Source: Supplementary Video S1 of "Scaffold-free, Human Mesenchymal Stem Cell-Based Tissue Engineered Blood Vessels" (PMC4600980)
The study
The authors build a small tubular vessel (nominal inner diameter 1 mm) without any scaffold. Aligned sheets of human mesenchymal stem cells, typically four, are rolled around a glass rod to form the wall; the rod is removed after maturation and the lumen is seeded with human cord-blood endothelial progenitor cells. They then test how the vessel behaves under flow and drugs.

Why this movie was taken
It belongs to the tests of vessel function. One engineered vessel, cultured under perfusion, sits in a perfusion chamber on a microscope stage and is filmed with a video camera while culture medium is pumped through it. In this test the flow rate is raised from 0.5 to 4 mL/min in doubling steps; which steps this clip covers, and when, is not stated. Single view, ordinary colour video, no fluorescent marker. No clock, flow label or scale bar is visible in the supplied frames; the frame interval is not given.

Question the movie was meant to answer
Does the outer diameter of the vessel change when the flow rate through it is changed, and if so, how?

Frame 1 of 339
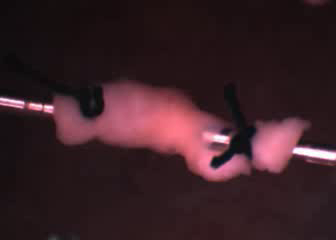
The living part of this system is a tube of human mesenchymal stem cells and the matrix they have secreted, tied by sutures onto a rigid cannula at each end so that medium can be pumped through its lumen. Rolled, aligned cell sheets form the wall. With no synthetic scaffold, its strength and recoil must come from the cells, their actomyosin and their collagen-rich matrix. Endothelial progenitors seeded on the lumen should line it, although neither they nor the lumen can be resolved here.

Raising flow loads the vessel in two ways. Shear drags on the lining, which in native arteries releases nitric oxide and relaxes the contractile cells. Luminal pressure may also rise and stretch the wall passively. Both would widen the tube, so outer diameter alone cannot separate them; a contractile response to stretch would oppose them.

At this moment the vessel is soft and uneven: the free wall between the ties is broad near one suture, then bends and narrows toward the opposite cannula, with a sagging fold beside that tie. This suggests a compliant wall that is not strongly or evenly distended, though uneven rolling or mounting could also shape it. One frame shows neither flow nor tone, so the mid-segment width serves as the baseline.

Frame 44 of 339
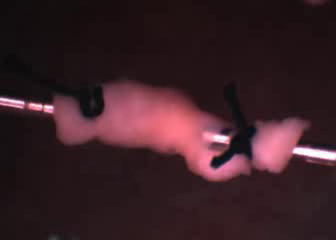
The vessel holds its calibre over this interval: both edges of the free wall, the bend and the sagging fold beside the tie stay where they were, with no sustained widening or narrowing. The load from the medium and the resistance of the wall, from cell tension and matrix together, therefore appear to be in balance at whatever flow is running. The wall also shows no visible beat in step with the pump and no spontaneous contraction, although movements smaller than the blurred wall edge, or falling between the sampled frames, would be missed.

This stillness does not show that the cells are unresponsive. The flow may simply not have been raised yet, or a dilation that depends on endothelial signalling may need longer than this unknown interval to develop. It does make the baseline steadier, so a later lasting shift of the mid-segment edges would stand out as a real response.

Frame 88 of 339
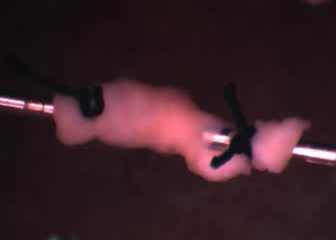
The vessel makes its first small widening in this interval. After holding still, the free wall widens by about 1.5% around frames 58 to 70, mostly within a few frames, and then stays at the new calibre. The edge opposite the fold does most of the moving. The fold-side edge moves much less, and only over the broad part near the suture. The tissue outside the ties and the fold do not shift, so the free wall itself has deformed. By eye the change is lost in the blur of the wall edge.

A fast rise that holds is what a soft cell-and-collagen wall would do if the pressure inside it stepped up: it stretches at once, then settles. That would fit an increase in flow, although no flow reading confirms one. Loss of cell tone through a sheared lining could also widen the wall, but in native arteries it usually develops over seconds to minutes, and the unknown frame interval prevents that comparison. There is little creep after the rise, so if this was passive stretch, the added strain was small enough for matrix and cells to carry it almost elastically.

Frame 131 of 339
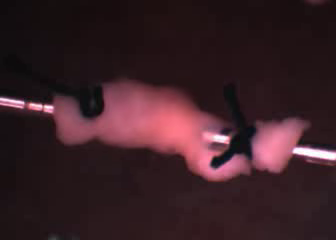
The vessel holds the slightly wider calibre it reached in the last interval. The free wall changes by only about 0.2% here, and the fold and both ties stay in place, so load and wall tension appear to have settled into a new balance.

The lack of recoil is informative. A passing pump surge would have let an elastic wall spring back, so whatever widened the vessel is being sustained. The near absence of creep suggests that the matrix and cells are not yielding under this load. Dilator signalling that was still building would be expected to keep widening the wall, so if the lining has contributed, its effect has already levelled off or is too small to detect.

The fold has not filled, although slack tissue should round out before a taut wall stretches. It may therefore lie outside the pressurised channel, which would make it a poor gauge of luminal pressure.

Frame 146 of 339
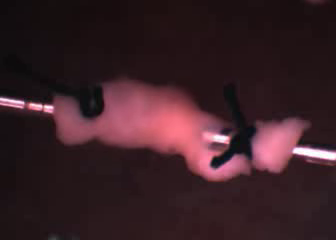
The vessel begins a second widening at the very end of this interval. The free wall holds steady until about frame 142, then gains roughly 1.1% in width, most of it in the last frame. The edge opposite the fold leads, and the fold-side edge has moved out only slightly. The widening is present along the whole free wall, while the fold and both ties stay put, so the preparation has not simply shifted.

A sudden onset after a long, quiet hold fits a new step in load on a compliant wall better than a slow process inside the tissue. A rise in flow that also raises luminal pressure is the simplest candidate, though no flow or pressure reading shows it. Faster loss of cell tone is possible if the frames are widely spaced. The uneven start suggests that the wall opposite the fold is thinner or softer, or that the tube is also bending a little as it fills. Whether the change lasts cannot be told from its first few frames.

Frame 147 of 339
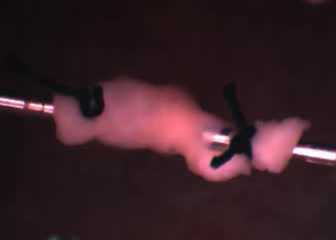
The vessel is widening fast: in this single frame the free wall gains about another 1.4%, nearly as much as its whole first widening. Both sides now move apart. The edge opposite the fold moves about twice as far as the fold-side edge, and the wall widens along its full length between the ties. The ties, the fold and the tissue outside the ties do not move.

Opposite walls separating between fixed ends is what a rise in luminal pressure should produce in a tube, and it argues against simple bending or one-sided yielding. The unequal movement probably reflects unevenly rolled or fused sheets, with the side opposite the fold giving way more easily. So abrupt a change fits elastic stretch better than nitric-oxide relaxation, which in native arteries usually takes seconds or longer. The real time between frames is unknown, however, so this remains an inference and not a measured rate.

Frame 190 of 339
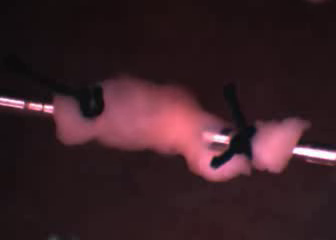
The vessel completes its second widening and then keeps yielding more slowly. The free wall gains about 2.7% in this interval, roughly half of it in the first eight or so frames, and it ends close to 7% wider than at the start of the movie. Both edges move outward, the one opposite the fold further, between ties that stay fixed. The outer diameter has therefore truly increased.

A fast rise followed by a long, slowing tail is the form expected of a viscoelastic wall under a stepped load: an elastic stretch first, then creep as collagen fibres and cell contacts rearrange. Relaxation of contractile cells by nitric oxide could add to the slow tail but explains the abrupt start less well. The broad wall also dims as it widens, while tissue outside the ties does not. A stretched wall that thins would do this, although the surface moving out of focus would look similar.

The fold still has not filled, but its margin beside the broad wall shifts very slightly toward the tie, as if the swelling wall were pressing or pulling on it. Without pressure readings, the share of each cause stays open.

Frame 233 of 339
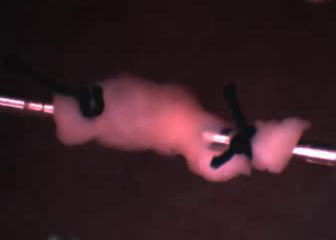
The vessel keeps its larger calibre and creeps a little further. The free wall gains about 1% over this interval, far more slowly than during the widening before it, and ends nearly 8% wider than at the start of the movie. The ties and the fold show no matching movement.

The wall does not recoil, which makes a brief pump pulse an unlikely cause and suggests that the load or the relaxation is being sustained. Creep that slows as collagen and cells take up the strain would give this near-plateau, and so would steady nitric oxide release from a sheared lining. In small resistance arteries, raised pressure triggers myogenic constriction that narrows the vessel (PMC5322222). No such narrowing appears here, perhaps because these mesenchymal cells are weakly contractile, the stretch is too small, or dilator signalling offsets it.

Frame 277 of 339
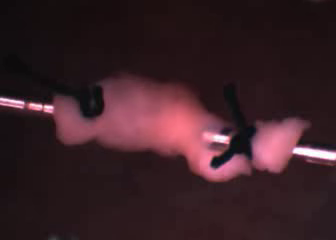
The vessel takes a third step outward in this interval. After its slow creep, the free wall widens by about 2% between roughly frames 238 and 250, then returns to slow creep and ends about 10.5% wider than at the start of the movie. Both edges move out. This time the gain is greatest along the shoulder, where the wall tapers toward the folded end, and the fold's near margin shifts slightly again. The ties hold still.

The pattern repeats that of the second widening, fast rise then slow tail, so a further step in load is the simplest reading. The step is smaller than the second. A collagen-bearing wall that stiffens as its fibres are drawn straight would give less for each added load, and contractile cells already close to fully relaxed would also have little dilation left. The load itself may simply have risen less. The shift of strain toward the shoulder suggests that the part near the suture has already used up much of its give. Lowering the flow would help to separate these: elastic stretch should reverse promptly, lost tone or creep more slowly.

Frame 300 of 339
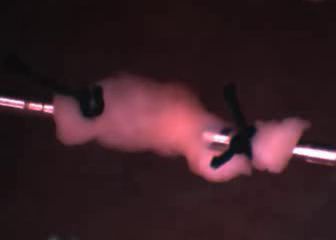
The vessel stays at its enlarged calibre with no further step. The free wall gains only about 0.2%, and the ties and the fold hold still, so inflow, outflow resistance and wall tension appear close to a new balance.

The creep that followed the third widening is dying away. A wall whose collagen fibres have been drawn taut would stiffen and settle like this, but so would contractile cells held at a lower tone by steady dilator signalling from the lining. The plateau therefore does not identify the cause. It also gives no sign that flow has been reduced, since the elastic part of the stretch should then have recoiled, unless the reduction was small.

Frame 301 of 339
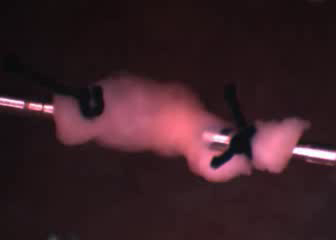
The vessel holds its enlarged calibre across this single-frame step, so the wall still appears to balance its load. The whole picture is re-rendered more coarsely here, including tissue outside the ties, so small shifts of either edge cannot be read as wall recoil or constriction. Averaged along the free wall, the width changes by only about 0.1%.

One frame is too short to test slow creep or a change in contractile tone driven by the lining. What it does exclude is a large, abrupt elastic response, such as the prompt narrowing expected if pressure had dropped sharply. Each of the three earlier widenings was many times larger than this redraw and confined to the free wall, so it does not weaken them.

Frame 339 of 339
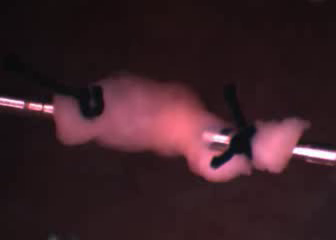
The vessel ends the clip at its enlarged calibre, about 11% wider than at the start, with the wall still balancing its load. Width changes by only about 0.3% in this interval, mostly while the redrawn picture settles, and then stays flat, so I do not count another dilation step.

Over the whole movie the free wall widens in three steps, near frames 59, 146 and 241, and holds its gain after each, without visible recoil or constriction. Raising flow from 0.5 to 4 mL/min by doublings also takes three steps, so the widenings probably mark the flow changes, although no flow reading confirms the match. The steps are about 1.5%, 6% with its slow tail, and 3%. The last doubling adds the most flow, so the smaller third response suggests a wall stiffening with stretch, or dilation nearing its limit. Abrupt onset and slow tail favour passive stretch and creep, but relaxation driven by the lining is not excluded. Separating them would need pressure and flow records, a return to low flow, and a comparison with vessels lacking endothelium or with nitric oxide synthase blocked.

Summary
The vessel is a tube of mesenchymal stem cells and secreted matrix, tied onto two cannulas and presumably lined by endothelial progenitors. Its calibre reflects a balance between luminal pressure, passive wall stiffness and cell tension; shear on the lining may lower that tension.

The free wall widens in three steps and keeps each gain. It holds still to about frame 57, then widens by about 1.5% around frames 58 to 70 and holds. The largest step starts near frame 143 and is steepest at frames 146 to 150. It adds about 4% quickly, and slow creep brings the wall to nearly 8% above its starting width by frame 237. A third step of about 2% runs from frame 238 to 250, and creep then fades. The vessel ends about 11% wider than it began (9–12.5%, depending on where the blurred edge is placed). Both sides move apart, the side opposite the fold about twice as far. The ties and the tissue outside them stay fixed, and there is no visible recoil, constriction or pump beat. Real times are unknown.

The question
The movie answers the first part well: outer diameter increases, in three sustained steps totalling about 11%. Fixed ties and unchanged tissue outside them argue against magnification or drift. Raising flow from 0.5 to 4 mL/min by doublings takes three steps, and the widenings start at fairly even spacing, near frames 59, 146 and 241. They are therefore probably the responses to 1, 2 and 4 mL/min. This is an inference from number and spacing, because no flow record is visible. If it holds, the vessel dilates at every increase but not in proportion to flow, with the middle step largest. The movie cannot separate passive distension by pressure from endothelium-driven relaxation. No flow reduction is evident, so reversibility is untested.

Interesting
1. Each of the two larger steps is an abrupt rise followed by a slowing tail, the form expected when a viscoelastic wall meets a stepped load. In similar perfused collagen-gel vessels, inlet pressure was 9.5–20 mmHg at 2–3.5 mL/min (PMC4757887), so a pressure contribution is plausible. I am confident of the course, not of the cause. Flow can be raised without changing central pressure by moving inflow and outflow reservoirs equally in opposite directions, as is done for arterioles (PMC9014203); repeat that with and without endothelium, and with nitric oxide synthase blocked.

2. The third step is smaller than the second, although the last doubling should add the most flow. The wall may stiffen as collagen fibres straighten, or cell relaxation may be nearing its limit. Confidence is moderate for the sizes and low for the reason. Measure pressure–diameter curves in a calcium-free relaxed wall and compare them with the live response.

3. The strain is uneven. The wall near the suture gains about 10%, the shoulder toward the folded end 12–15%, and the stretch beside the inner bend only about 7%, while the fold barely moves. The broad wall also dims by about a tenth in steps with the widening, which may mean it is thinning or moving out of focus. Map wall thickness by optical coherence tomography during flow, then section for collagen and sheet fusion.

4. The wall shows no constriction after widening, unlike the myogenic response of small resistance arteries. In related collagen-gel vessels, mesenchymal stem cells expressed contractile proteins less strongly than fibroblasts did (PMC4757887), so weak tone is plausible; masking by dilator signals is also possible. Confidence is low. Raise pressure at constant flow, with and without a Rho-kinase inhibitor.

